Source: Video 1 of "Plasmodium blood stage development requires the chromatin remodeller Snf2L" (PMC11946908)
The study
The authors ask what PfSnf2L, an ISWI-related ATPase, does in the blood stages of the malaria parasite. They use a line in which the HA-tagged gene can be cut out by rapamycin-activated DiCre recombinase, and compare induced (iKO) with non-induced (noKO) parasites.

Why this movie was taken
It is the non-induced control (noKO) for live imaging of egress, the exit of daughter parasites (merozoites) from the host red blood cell. Mature schizonts, the multinucleate stage inside the red cell, were Percoll-purified and filmed. One representative schizont is shown. A single greyscale panel that looks like transmitted light; no fluorescent marker is mentioned for this movie. 201 frames, 249 by 249 pixels. The printed clock runs from 00:00 to 06:40, most likely minutes:seconds, so about 2 s per frame. No scale bar is visible in the first and last frames and no pixel size is stated.

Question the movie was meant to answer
When the knockout is not induced, does the schizont leave its host cell during filming, and if so, how does this proceed and how are the merozoites arranged afterwards?

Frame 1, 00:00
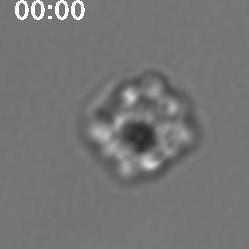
This is a late *P. falciparum* schizont still inside its red cell, apparently mature and shortly before any exit. Refractile lumps, probably individual or overlapping merozoites, surround a compact, dark central mass. That mass is almost certainly haemozoin, the crystallised haem left from digested haemoglobin, held in the residual body where the digestive vacuole ended up. The parasites bulge the outline into lobes, and along one flank a thin rim stands off from them, probably host membrane with a little remaining cytosol. No merozoite lies outside, so the host cell still holds the brood.

Two membranes confine the merozoites: the parasitophorous vacuole membrane and, outside it, the red cell membrane with its spectrin skeleton. From other work, rising cGMP activates the kinase PKG, calcium is mobilised, and the protease SUB1 is released into the vacuole. The vacuole membrane breaks first; SUB1-activated SERA6 then helps dismantle the host skeleton, and the red cell membrane ruptures within minutes. Transmitted light cannot show whether the vacuole membrane is still intact here.

PfSnf2L is a nuclear remodeller, so it would most likely affect egress indirectly, through the timely expression of late-stage genes. With the gene unexcised, this control tests whether this schizont can rupture and disperse its merozoites normally.

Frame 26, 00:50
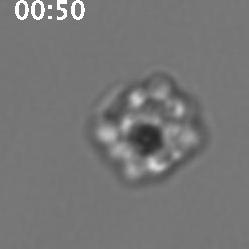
The schizont holds its brood for these 50 s: the host membrane stays closed, no merozoite is outside, and the whole cell only drifts slightly as a unit. The refractile lumps keep their neighbours around the haemozoin, and the host rim still stands off along the same flank. The merozoites are therefore still packed in place and are not tumbling freely inside the red cell.

The one small difference is on the flank opposite that rim, where a diffuse patch beside the haemozoin now resolves into more separate lumps. This could be slight shifting of merozoites, but a small tilt or focus change would look the same, so it is not evidence that the vacuole membrane has broken.

In other work, schizonts often round up, and their merozoites become more distinct or mobile, in the minutes before rupture. The lobed outline here shows no clear rounding. SUB1 could already have been released without any visible sign, so the stillness does not place the parasite before that step.

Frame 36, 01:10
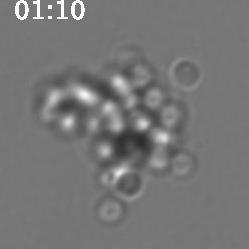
The schizont has ruptured, and its merozoites are leaving the red cell. First, between about 00:54 and 01:04, the lobed cell rounds up without swelling: the standing rim and the dark pocket beneath it fade, and the merozoites separate into distinct lumps arranged radially around the haemozoin. This is the rounding absent at 00:50. In other work the vacuole rounds up, then ruptures, and the red cell membrane is perforated before it opens [PMC11731718]. The loosened merozoites and fading rim would fit the last two steps, vacuole rupture and loss of host cytosol through pores, but no membrane is resolved and a small focus change could add to the fading.

At 01:06 one merozoite is already free beside the flank opposite the former rim, with another at the edge behind it, while most of the brood remains packed. By 01:10 many have spread outwards as separate round bodies, and the haemozoin stays among those still clustered.

In other work, pressure ejects the first merozoites through a small opening, then the red cell membrane curls back and everts, pushing out the rest. The order and speed fit this. The curved, refractile mass on the side away from the first exit could be curled membrane with merozoites, or simply overlapping merozoites. This uninduced parasite can therefore open its host cell.

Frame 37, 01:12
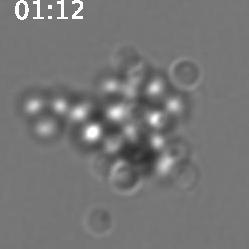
The brood is still spreading 2 s later, now mainly on the side away from the first exit. The curved refractile mass there has opened into a short chain of separate round merozoites, the outermost displaced by a little under one merozoite width. The mass I left open as possible curled membrane was therefore at least largely overlapping merozoites; everted host membrane may still be present but is not resolved.

A push this fast and outward fits stored elastic energy in the recoiling red cell membrane, probably with crowded merozoites springing apart, better than active gliding, though two frames cannot separate these. The push is uneven. The outlying merozoite beyond the haemozoin, one of the nearest candidates for the one freed first, moves about half its width farther out. A ring-like merozoite at the opposite end of the cluster, which came out only by 01:10, hardly moves and may have settled.

Several merozoites near that stationary one change from rings to bright spots while it stays a ring, so they are probably shifting in depth. The haemozoin moves slightly but remains compact among the clustered merozoites, as expected for a residual body left intact.

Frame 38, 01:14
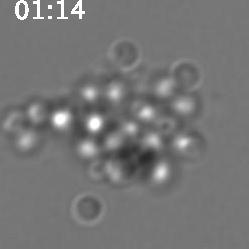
The brood is still loosening after rupture, although the spread is no longer outward everywhere. The chain on the side away from the first exit moves out together by somewhat under one merozoite width, swinging slightly toward the haemozoin side. Between the chain and the haemozoin the remaining merozoites are less crowded, and at the cluster edge one that was a faint, overlapped ring is now a distinct round body. This is probably release of packing plus flow from the opened cell, with any remaining membrane recoil unresolved.

The outlying merozoite beyond the haemozoin now shifts about half its width sideways and slightly back toward the cluster. It is therefore not simply coasting away from an earlier push; at this scale viscosity stops such motion almost at once. Local flow or Brownian motion probably carries it, and an unseen membrane tether is possible.

The haemozoin stays nearly in place but looks more lobed, which could be rotation or overlying merozoites rather than fragmentation. Most merozoites still remain near it, so rupture is well ahead of full dispersal.

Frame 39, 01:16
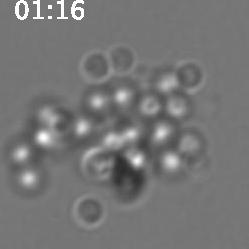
The released brood is still rearranging, and the residual body is beginning to come clear of it. The haemozoin shifts about half a merozoite width outward, and merozoites that lay over or beside it now sit mostly to one side. It reads again as one compact mass, so its lobed look at 01:14 was probably overlying merozoites or rotation, not fragmentation.

The far chain keeps swinging toward the haemozoin side, its outer members by roughly a merozoite width or more, without spreading farther from the cluster. Flow, or a shared adhesion or membrane remnant, could move them together; directed gliding is not evident. A bright arc has appeared beside the haemozoin. It could be curled host or vacuole membrane, but overlapping merozoite edges would look similar.

The outlying merozoite and the stationary ring at the opposite end of the cluster barely move, while a new ring appears next to another ring-like merozoite. Ring-like merozoites are probably at a similar depth, perhaps settling on the glass, while the bright ones lie at other depths.

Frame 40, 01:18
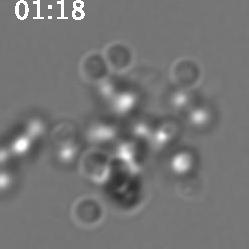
The brood is now dispersing on two fronts. The far chain, which was swinging without gaining distance at 01:16, moves outward by roughly three-quarters to one merozoite width in 2 s, and its outermost members reach the edge of the view. Its members keep much of their spacing, so shared flow or loose attachment probably carries them. On the opposite side, bright merozoites also sit farther out and more separately, so the whole group is not simply drifting one way.

The ring-like merozoites, including the outlying one, scarcely move while their neighbours rearrange. This supports settling on the glass, or at least slower flow near it.

The arc beside the haemozoin now reads as a ring of merozoite size with its bright edge on the other side. It was therefore more likely an overlapping or turning merozoite than curled membrane, though a small membrane vesicle remains possible. The haemozoin shifts slightly farther out and shows more internal texture, but remains one mass. Faint rings elsewhere may be merozoites at other depths or membrane remnants.

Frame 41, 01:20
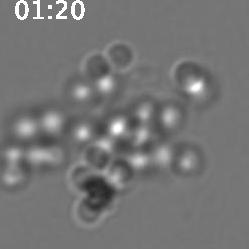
The burst phase appears to be over, and the brood now jostles back and forth instead of pushing steadily outward. The far chain, which I read at 01:18 as one of two dispersal fronts, has come back inward by about a third to half a merozoite width, so that outward shift was not sustained recoil. Brownian motion could move free bodies of this size by about a merozoite width in 2 s, probably helped by weak flow; matching individuals is uncertain.

The residual body is free to move too: its haemozoin shifts about one merozoite width sideways and now overlaps the outlying merozoite, which stays put. Several merozoite-sized rings flank it, so it has not come clear of the brood, as 01:16 suggested. These could be settling merozoites, though membrane vesicles remain possible. The other outer ring-like merozoites also hold still, consistent with contact with the glass.

Roughly two dozen bodies can now be distinguished, within the usual *P. falciparum* brood size, suggesting the merozoites have largely separated.

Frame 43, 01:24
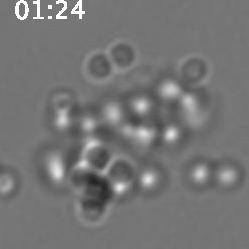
The released merozoites now behave largely as separate bodies. The far chain, which I thought at 01:18 might be held by loose attachment, breaks up within 4 s: one merozoite stays at the edge of the view, while others move nearer the main group or may have left the view, so any such link was weak or brief. On the opposite side, two merozoites lie well clear of the cluster, overlapping at 01:22 and about one width apart by 01:24. Such uncoordinated moves of one or two widths are what Brownian motion would give, perhaps with residual flow; gliding need not be invoked.

The ring-like merozoites hold still, both at the outer margin and packed around the residual body, their rims now better defined. Settling on the glass remains the likeliest reason, though those beside the haemozoin may also adhere to it. The haemozoin changes outline without travelling far, probably by turning, and shows no clear fragmentation. No opened host membrane is resolved.

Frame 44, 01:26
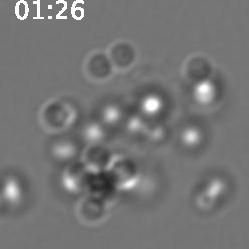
The freed merozoites keep mixing as largely separate bodies, with no renewed outward push. In the loose group beyond the haemozoin they thin out, and one probably shifts about three-quarters of a merozoite width outward, though matching is uncertain. The two lying well clear overlap again after being about one width apart. Repeated closeness could mean weak adhesion, but chance encounters and changes in depth would look the same.

The haemozoin shifts by up to half a merozoite width, or turns, and uncovers the outlying ring-like merozoite, which stays put. The rings on its other flanks also barely move. This weakens the idea from 01:24 that they are stuck firmly to the residual body and favours contact with the glass.

One merozoite at the cluster margin now becomes ring-like, probably settling, while the one at the edge of the view turns from ring to bright spot, probably by changing depth or tilting. A ring therefore need not mean lasting attachment.

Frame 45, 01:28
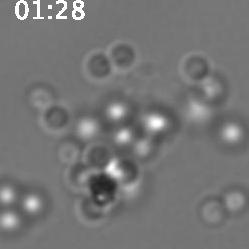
Thermal jostling, perhaps with weak flow, still seems to be moving the unsettled merozoites, while the ring-like ones keep their places. Where one merozoite lay at the edge of the view, three now lie apart. At least some of the new arrivals probably came back into view, supporting the suggestion at 01:24 that members had left it, although bodies stacked in depth could also have separated.

The two merozoites well clear of the cluster are again about one width apart, but the pair has shifted outward together by roughly half to three-quarters of a width. That keeps weak adhesion or shared flow plausible beside chance encounters.

At the cluster margin, the ring with a bright edge resolves into a stationary ring and a fainter body on its other side, so the edge was probably an overlapping merozoite passing at another depth. The haemozoin shifts slightly, partly re-covering the outlying ring; it stays one compact mass, with no sign that the residual body is breaking up.

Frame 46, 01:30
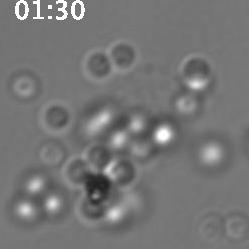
Small groups of released merozoites seem to move as units, on top of the general jostling. The three at the edge of the view travel back inward by roughly one merozoite width, turning by perhaps 25–30° while keeping their triangle and near-contact spacing. Three independent Brownian particles would be unlikely to do that, so they probably adhere or share a membrane remnant, though a local swirl of flow could also carry them. My 01:24 inference that any link in this part of the brood was weak or brief was therefore probably too general.

The pair well clear of the cluster behaves similarly: it shifts outward and turns while staying about one width apart, and both members fade to faint rings, probably by changing depth together. This favours weak adhesion over repeated chance encounters.

Elsewhere, single merozoites move in different directions, with no collective outward push. Most darker rings hold their places, and the haemozoin shifts only slightly, still compact.

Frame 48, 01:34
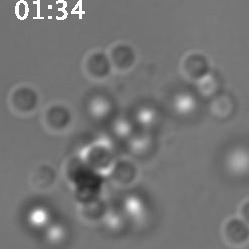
Settling is now drawing more merozoites out of the jostling population. The pair well clear of the cluster, faint at 01:30, becomes darker rings by 01:32 and barely moves by 01:34, still about one width apart after turning, so it probably remained adhered on reaching the glass. The outer merozoite beyond the settled ring also darkens but still shifts by nearly half a width, so reaching that depth does not by itself mean firm attachment.

The triangle at the edge of the view moves together to 01:32, but by 01:34 only two bodies remain visible, with nearly unchanged spacing and orientation. My 01:30 case for linkage now holds best for those two; the third may have detached, left the view or become stacked with another in depth.

Bright crescents around the ring beside the haemozoin are probably unsettled merozoites overlapping it, although curled membrane is not excluded. The haemozoin moves by nearly half a width and probably tilts, while most rings around it hold still.

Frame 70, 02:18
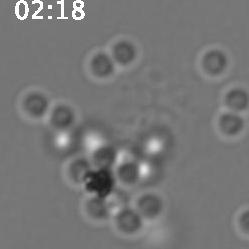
Settling now dominates. Over these 44 s the released merozoites fall out of the jostling population, and the dark, ring-like ones rise from about ten to about fourteen. Two become rings beside the residual body by 01:42, and another two pair up at the far margin by 01:48; all four then stay nearly still. A body this small should sink at roughly 0.1 µm/s, so this pace fits passive sedimentation and adhesion to the glass. No settled merozoite travels steadily, so gliding is not evident. The remaining bright merozoites still wander, and several have probably left the view.

The ring beside the haemozoin stands clear by 01:56, so its earlier bright crescents were overlapping merozoites, not curled membrane. The haemozoin turns and shows a granular, crystal-like texture but stays compact within a loose rosette of settled merozoites. Faint mottling persists in the cleared area between the merozoites, possibly fragments of host membrane; no intact ghost is visible.

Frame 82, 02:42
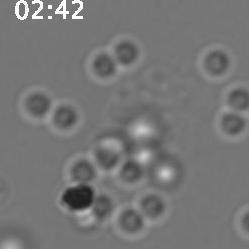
The residual body has slipped out of the middle of its rosette, so the settled merozoites are not holding it there. The haemozoin first turns roughly in place, going from a broad, granular mass to a narrow one by 02:38. By 02:42 it has moved a little over one merozoite width, ending beside the merozoites it used to separate. Those merozoites hold their places, which supports adhesion to the glass rather than to the residual body. Weak flow or Brownian motion probably carried it, and it remains compact.

Settling has stalled: the dark ring-like merozoites stay at about fourteen, so my 02:18 reading that settling dominated does not extend to this interval. Half a dozen or so others still wander and change depth, some passing over settled neighbours without joining them. Thermal motion can probably keep bodies this light several micrometres above the glass, so staying down may require adhesion as well as sinking. No settled merozoite glides. The faint mottling persists where it was, consistent with membrane fragments on the glass.

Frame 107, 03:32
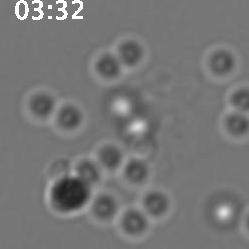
The residual body now joins the fixed layer. It moves about another half merozoite width out of the rosette by 03:00, while its haemozoin goes from narrow and lobed to broad and round between 02:56 and 03:02, probably by turning or changing depth rather than swelling. It had been jostling by roughly a fifth of a merozoite width every 2 s; from 03:02 it keeps its place as steadily as the merozoites around it, so it has probably settled on the glass too. A faint ring lies against one side of it at 02:52 to 02:58, and one appears at its outer side by 03:06 and next to the nearest rosette merozoite from 03:08. This may be a single merozoite attached to it, although the ring is lost from view in between.

About fourteen settled merozoites keep their spacing for these 50 s, apart from a small drift shared by the whole field, so adhesion to the glass still fits and gliding is not evident. The bright merozoites roam several widths and return, as diffusion above the glass allows. One at intermediate depth probably stays with the same two rosette merozoites, lying over or between them; it may be loosely stuck to them, though its identity between sightings is uncertain. No red cell is in view, so the merozoites have no visible target to invade.

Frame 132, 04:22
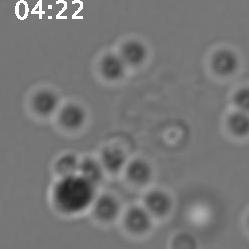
The settled layer holds, but the mobile remainder still exchanges contacts with it. The two bright merozoites travel between one and two widths in 4 s and come back, yet stay about one width apart in nearly every view until 03:58, so they were probably linked. The intermediate-depth ring stays over the same two rosette merozoites until at least 03:42 and is probably still there, partly hidden by the bright ones, at 03:58; a loose attachment remains plausible. Another merozoite enters from the far margin by 03:38, becomes a ring two to three widths from the rosette by 03:48, lies beside the settled far pair at 04:00 and then lifts away.

Around 04:00 the group over the rosette breaks up. One merozoite crosses the rosette within about 4 s and probably leaves the view, one wanders off brightly, and one is ring-like over a settled merozoite by 04:06. Which of the three this is cannot be told. It comes off that neighbour at 04:08 and 04:12 and returns each time, so it is loosely held there or simply diffusing close by.

The ring beside the haemozoin fades and darkens in place, supporting a merozoite tethered to the now stationary residual body. Fixed merozoites shift only with the shared field drift and do not glide. In other work, free merozoites lose invasive capacity within minutes; this movie cannot show whether these have.

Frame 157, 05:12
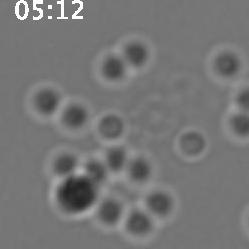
The mobile remainder is nearly gone from view: two wandering merozoites sink toward the settled layer, while the others disappear near the edge by 04:48, probably leaving the view. Contact with the rosette did not capture either of the two. The one over the rosette at 04:22 hovers within about one width of the same neighbour until 04:40, then moves away by 04:42. The second touches another rosette member between about 04:26 and 04:34 and leaves it.

Both then change from bright bodies to faint rings between 04:42 and 04:48. The first is a dark disc from 04:50; the second first darkens then too, but keeps alternating between dark and almost invisible, so it is still moving in depth. Neither then strays more than about two-thirds of its width. Settled neighbours change little in contrast, so focus drift alone is unlikely to explain this descent. Both stay paler than most settled merozoites, so they may sit slightly higher, and firm adhesion is unproven.

The ring beside the residual body darkens to match its neighbours by about 04:45, so it has probably settled as well, while one at the far edge drifts almost out of view; about fourteen dark merozoites therefore remain visible. They and the compact haemozoin keep their arrangement apart from small shared drift, with no gliding evident. The faint mottling also persists.

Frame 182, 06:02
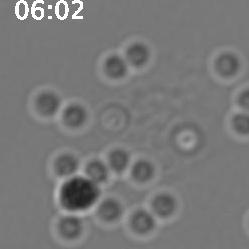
The two late descents prove reversible: both pale merozoites leave the depth of the settled layer again. The first fades by 05:28 and the second by 05:46; both are bright at 05:54, when the first has strayed about one width before drifting partly back. Sinking therefore did not lead to firm adhesion, so their near-stillness at 05:12 was a pause. A focus shift probably gave settled merozoites their paler centres from about 05:46, but the first faded earlier, and by 06:02 it is faint again while the second stays bright, so they move independently, probably by thermal motion.

Meanwhile the residual body gains a second merozoite on its outer side. A faint ring appears at the edge of the view at 05:24, a bright crescent lies against the haemozoin at 05:26 to 05:28, and by 05:30 a dark, ring-like merozoite sits there. It shifts by about half its width, then stays from 05:34. This is most likely a wanderer that came back into view and settled, although adhesion to the residual body could also have caught it. The merozoite I suggested was tethered there still lies on the other flank, so this is a different one, and about fifteen settled merozoites are now in view. The others hold their arrangement without gliding, and the haemozoin remains compact.

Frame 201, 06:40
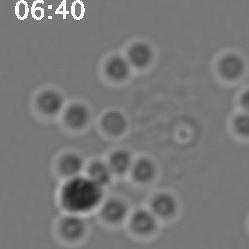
The two unsettled merozoites now look loosely held rather than free. The first changes depth repeatedly within seconds: it is a dark disc at 06:06, bright at 06:10, almost invisible at 06:14, bright at 06:16 and dark again at 06:20, then varies between pale and dark to the end. It is therefore probably bobbing at or just above the settled layer. The second stays ring-like and brighter than its surroundings, though dimmer, still apparently at another depth. Yet both keep within about half a width of a mean position for 38 s, whereas a free body this size should diffuse several widths. My 06:02 reading of unrestrained thermal motion and a mere pause therefore looks too simple. A flexible link to the glass or to the neighbouring mottled material, possibly membrane debris, would allow such bobbing, but no tether is resolved.

The other fifteen or so merozoites and the compact haemozoin hold their arrangement, without gliding. This uninduced schizont thus ruptured about 65 s into filming, dispersed most of its brood within some 20 s, and left individually separated merozoites, several loosely grouped around an intact-looking residual body.

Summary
A mature *P. falciparum* schizont must break two membranes, the vacuole's and the red cell's, to free its merozoites. Other work places a PKG, calcium, SUB1 and SERA6 cascade behind this; none of it is visible here. The host cell held its brood until about 00:54, then rounded up by 01:04 without swelling. The host rim faded and the merozoites became distinct around the haemozoin, which may reflect vacuole rupture and leakage of host cytosol. The first merozoite was outside by 01:06 and many had spread by 01:10. Stored tension in the red cell membrane probably drove this burst, which had ended by about 01:20.

Brownian motion and weak flow then seem to have moved the merozoites, some of them in small linked groups. By 02:18 about fourteen had become dark, ring-like and nearly still, probably by settling and sticking to the glass. Most of the others kept wandering and left the view. The residual body, with its compact haemozoin, slipped out of its rosette by 02:42, moved a little farther to 03:00, and then became as still as the settled merozoites. Two more merozoites later settled against it. At 06:40 about fifteen settled merozoites remained in view, with two loosely held ones at slightly different depths.

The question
Yes: this non-induced schizont leaves its host cell, rupturing about 65 s into filming. The movie answers this clearly for one cell. The intact schizont (00:00 to 00:50), rounding (00:54 to 01:04), first exit (01:06) and burst (01:10 to 01:18) show the sequence. Afterwards the merozoites are individually separated: some lie in pairs or alone well away, and several form a loose rosette beside the haemozoin (02:42, 06:40). In the paper's matching movie of an induced parasite, the host cell also opens but most merozoites are still clumped near the haemozoin at 06:40.

It answers the mechanism only partly. Transmitted light resolves neither vacuole membrane rupture nor host membrane curling. One control cell cannot show how often egress succeeds, or what PfSnf2L contributes; that needs many noKO and iKO schizonts.

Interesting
1. Some merozoites stay linked after release. A trio moved and turned together at 01:28 to 01:30, two bright merozoites roamed about one width apart from 03:32 to 03:58, and several pairs persist on the glass. They could be sisters, or joined by surface adhesins or membrane remnants. I am moderately confident of linkage, not of its cause. Tracking sisters through segmentation, with a membrane dye, would separate these.

2. The residual body separates from most merozoites without breaking up, moving over one merozoite width between 02:38 and 02:42 and stopping at about 03:00. This suggests complete segmentation and an intact enclosing membrane. I am confident of the movement, less so of the membrane. A plasma membrane marker such as MSP1, with electron microscopy, could test it.

3. Two merozoites bob in depth but mostly stay near one place, beside faint mottling (04:50 to 06:40). Host membrane fragments might tether them; this is a guess. Labelling glycophorin or the red cell lipids before egress would show whether the mottling is host membrane. Settled merozoites also never visibly glide, though other work reports gliding that depends on the surface and is weak on albumin-coated glass [PMC13212327]; actin inhibitors and coated glass would show whether the surface or their motor limits it.

